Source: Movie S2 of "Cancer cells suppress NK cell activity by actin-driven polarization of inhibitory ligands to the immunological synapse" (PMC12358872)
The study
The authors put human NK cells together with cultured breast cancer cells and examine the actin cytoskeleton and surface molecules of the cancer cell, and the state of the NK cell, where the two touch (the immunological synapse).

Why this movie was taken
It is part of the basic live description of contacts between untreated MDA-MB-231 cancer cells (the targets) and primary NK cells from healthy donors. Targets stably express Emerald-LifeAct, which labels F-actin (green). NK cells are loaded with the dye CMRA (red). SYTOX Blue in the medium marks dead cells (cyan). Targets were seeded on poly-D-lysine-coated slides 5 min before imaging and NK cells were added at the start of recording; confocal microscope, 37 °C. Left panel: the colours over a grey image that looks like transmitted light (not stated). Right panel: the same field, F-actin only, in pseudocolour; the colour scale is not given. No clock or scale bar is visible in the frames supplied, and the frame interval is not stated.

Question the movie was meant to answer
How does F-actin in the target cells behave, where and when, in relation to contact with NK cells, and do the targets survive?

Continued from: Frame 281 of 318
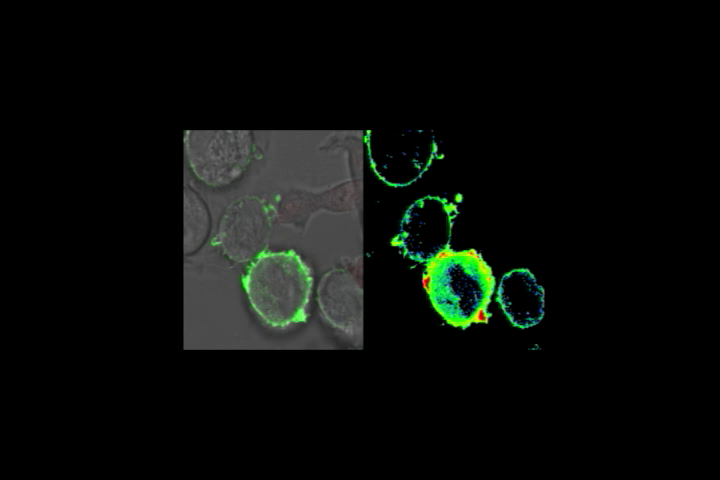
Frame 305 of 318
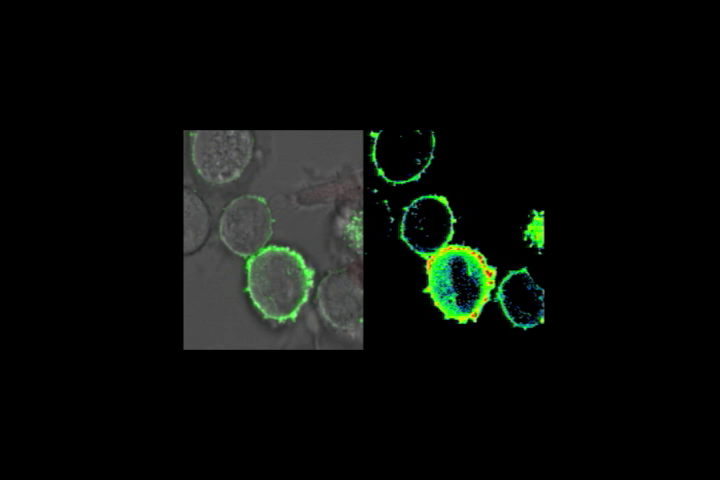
The central target loses its NK-facing protrusions as the bridging NK cell withdraws. Its knob gives way to fine spikes pointing at the retreating front, then to nearly smooth cortex, leaving slight thickening on that shoulder; faint pale fibres still span the gap, so release may be incomplete. The separate LifeAct-positive tip stays beside the NK front and is at its brightest just before its signal drops to background. A pale round outline remains near that place, so the tip more likely left the focal plane or lost its label than entered the NK cell, though uptake is not excluded. The opposite clump also vanishes, so this quieting is not purely contact-dependent. Another CMRA-positive NK cell meanwhile crawls up to the bridging one, away from the target.

The lower target's patch facing the departed NK cell subsides, while foci build on the far upper flank and its rim becomes studded with small spikes, consistent with unpolarised remodelling.

The lower-right target is flattened against a CMRA-positive NK cell, with its LifeAct rim there still thin. A bumpy, LifeAct-speckled cell enters at the edge beside the NK cells, perhaps the rear target returning. No target shows SYTOX.

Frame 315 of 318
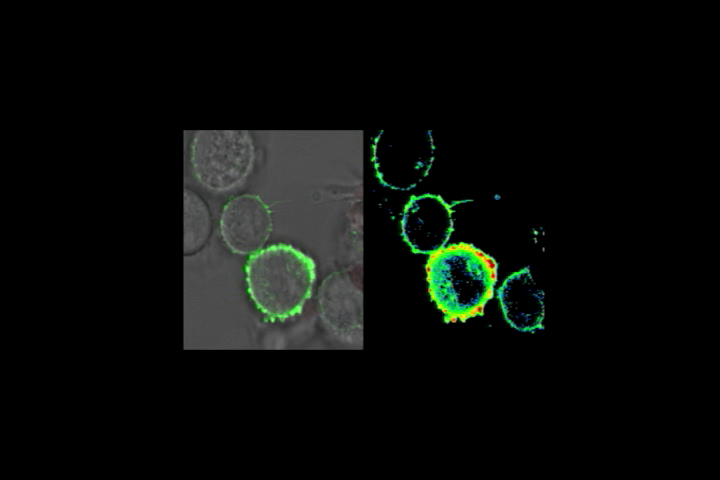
The retreating NK cell is still tethered to the central target, which supports the earlier suspicion of incomplete release. As its CMRA-positive body withdraws, faint LifeAct fragments in the gap give way to one long, thin strand rooted on the target's shoulder, in line with pale fibres reaching the NK rear. Its thinness and the near-smooth cortex favour a pulled membrane tether or retraction fibre over a synaptic actin plaque. A small round body first lies close to where the detached tip was last seen, without LifeAct signal; a similar, weakly LifeAct-positive one then lies much nearer the NK rear. If these are one body, the departing NK cell may be dragging it along the fibres, but neither its identity nor uptake is shown.

The lower target's upper-flank knobs flatten into a dense cortical band without visible NK contact. Its lower corner briefly sharpens into a spike as CMRA-positive material appears beside it, but a focus was already there.

The lower-right target still shows little F-actin along its NK-indented contact. The speckled cell largely fades, probably leaving the plane. Near the movie's end, no target shows SYTOX, so visible contact has not led to detected membrane failure.

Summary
Each MDA-MB-231 target keeps a thin cortical F-actin shell that it locally rebuilds into knobs, spikes and bands, while CMRA-positive NK cells crawl over it, pause, stay tethered and often leave. The central target carries dense foci before any visible NK contact (frames 1–18). An NK cell pushes into its junction with the large target, and the actin bridge there breaks up (frames 18–90). During the broad contact that follows, F-actin collects at the contact's margins more than across it (frames 94–128); spikes and a wedge then face that NK cell (frames 147–190). NK cells arriving from below coincide with a new knob and then a band (frames 195–219), which persists after they leave the plane, but a tightly docked NK cell at frame 233 faces thin cortex. A lower target concentrates F-actin beside an NK lobe (frames 243–257); this bias fades after the NK cell leaves (frames 262–281), and new foci form elsewhere. By frame 315 the central cortex is nearly smooth, with one thin strand toward a withdrawing NK cell. No target becomes SYTOX-positive in any frame.

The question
The movie answers partly. Target F-actin sometimes accumulates at or beside NK contacts, most clearly at frames 195–219 and 243–257, and can outlast them (frames 219–248, 262–272). The response is inconsistent: the lower-right target keeps a thin rim despite contact (frames 90, 315), as does the central target at frame 233. Dense foci also form without visible NK contact (frames 1–27, 214, 315), so causation is not established. The movie holds only 67 distinct images, each repeated for about five frames, so steps such as frames 238–253 are single time points and fast events are missed. Focal shifts and clipped display signal confound the lower target's apparent gain, and a single plane can miss contacts. No target takes up SYTOX; in Movie S4 of the same study the dye marks a contacted target's nucleus, so the stain can report death there. Later death or sublethal damage cannot be excluded. In other work, synaptic F-actin accumulation in cancer cells goes with less granzyme B and less apoptosis [PMC10585106], but whether enrichment protects targets is untested here.

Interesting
1. The central target repeatedly forms spikes on the flank facing a tethered NK cell (frames 147–243), yet their length does not follow the NK cell's distance: they lengthen both as it withdraws (frames 185–190) and as it returns (frames 219–224). Passive pulling alone is therefore a poor explanation; active filopodia or local signalling may contribute. NK cells are known to form membrane nanotubes with targets [PMC3480409]. I am moderately confident in the location, not the cause. Fast 3D imaging with a membrane marker, integrin blockade and micropipette pulling could test it.

2. The lower target has a far stronger LifeAct signal than its neighbours, and about half of it lies in the NK-facing quarter at frames 253–257, falling to about a fifth by frame 315 as foci build on the far rim. Targets may differ in cortical activity, or simply in reporter expression, and the plane deepens meanwhile. My confidence in a true difference is low. Volumetric imaging with an expression reference, phalloidin staining and NK-free controls would help.

3. A LifeAct-positive tip seems to separate from the central target and lie near the NK front (frames 281–300), then loses its signal between two images while a pale round outline remains (frame 305). Similar round bodies lie along the fibres at frames 310 and 315, the later one nearer the NK rear. This could be shedding, dragging along a tether or attempted trogocytosis. Confidence is low, because an out-of-plane link is possible. Membrane-labelled targets, 3D tracking and flow cytometry for target membrane on NK cells could test it.

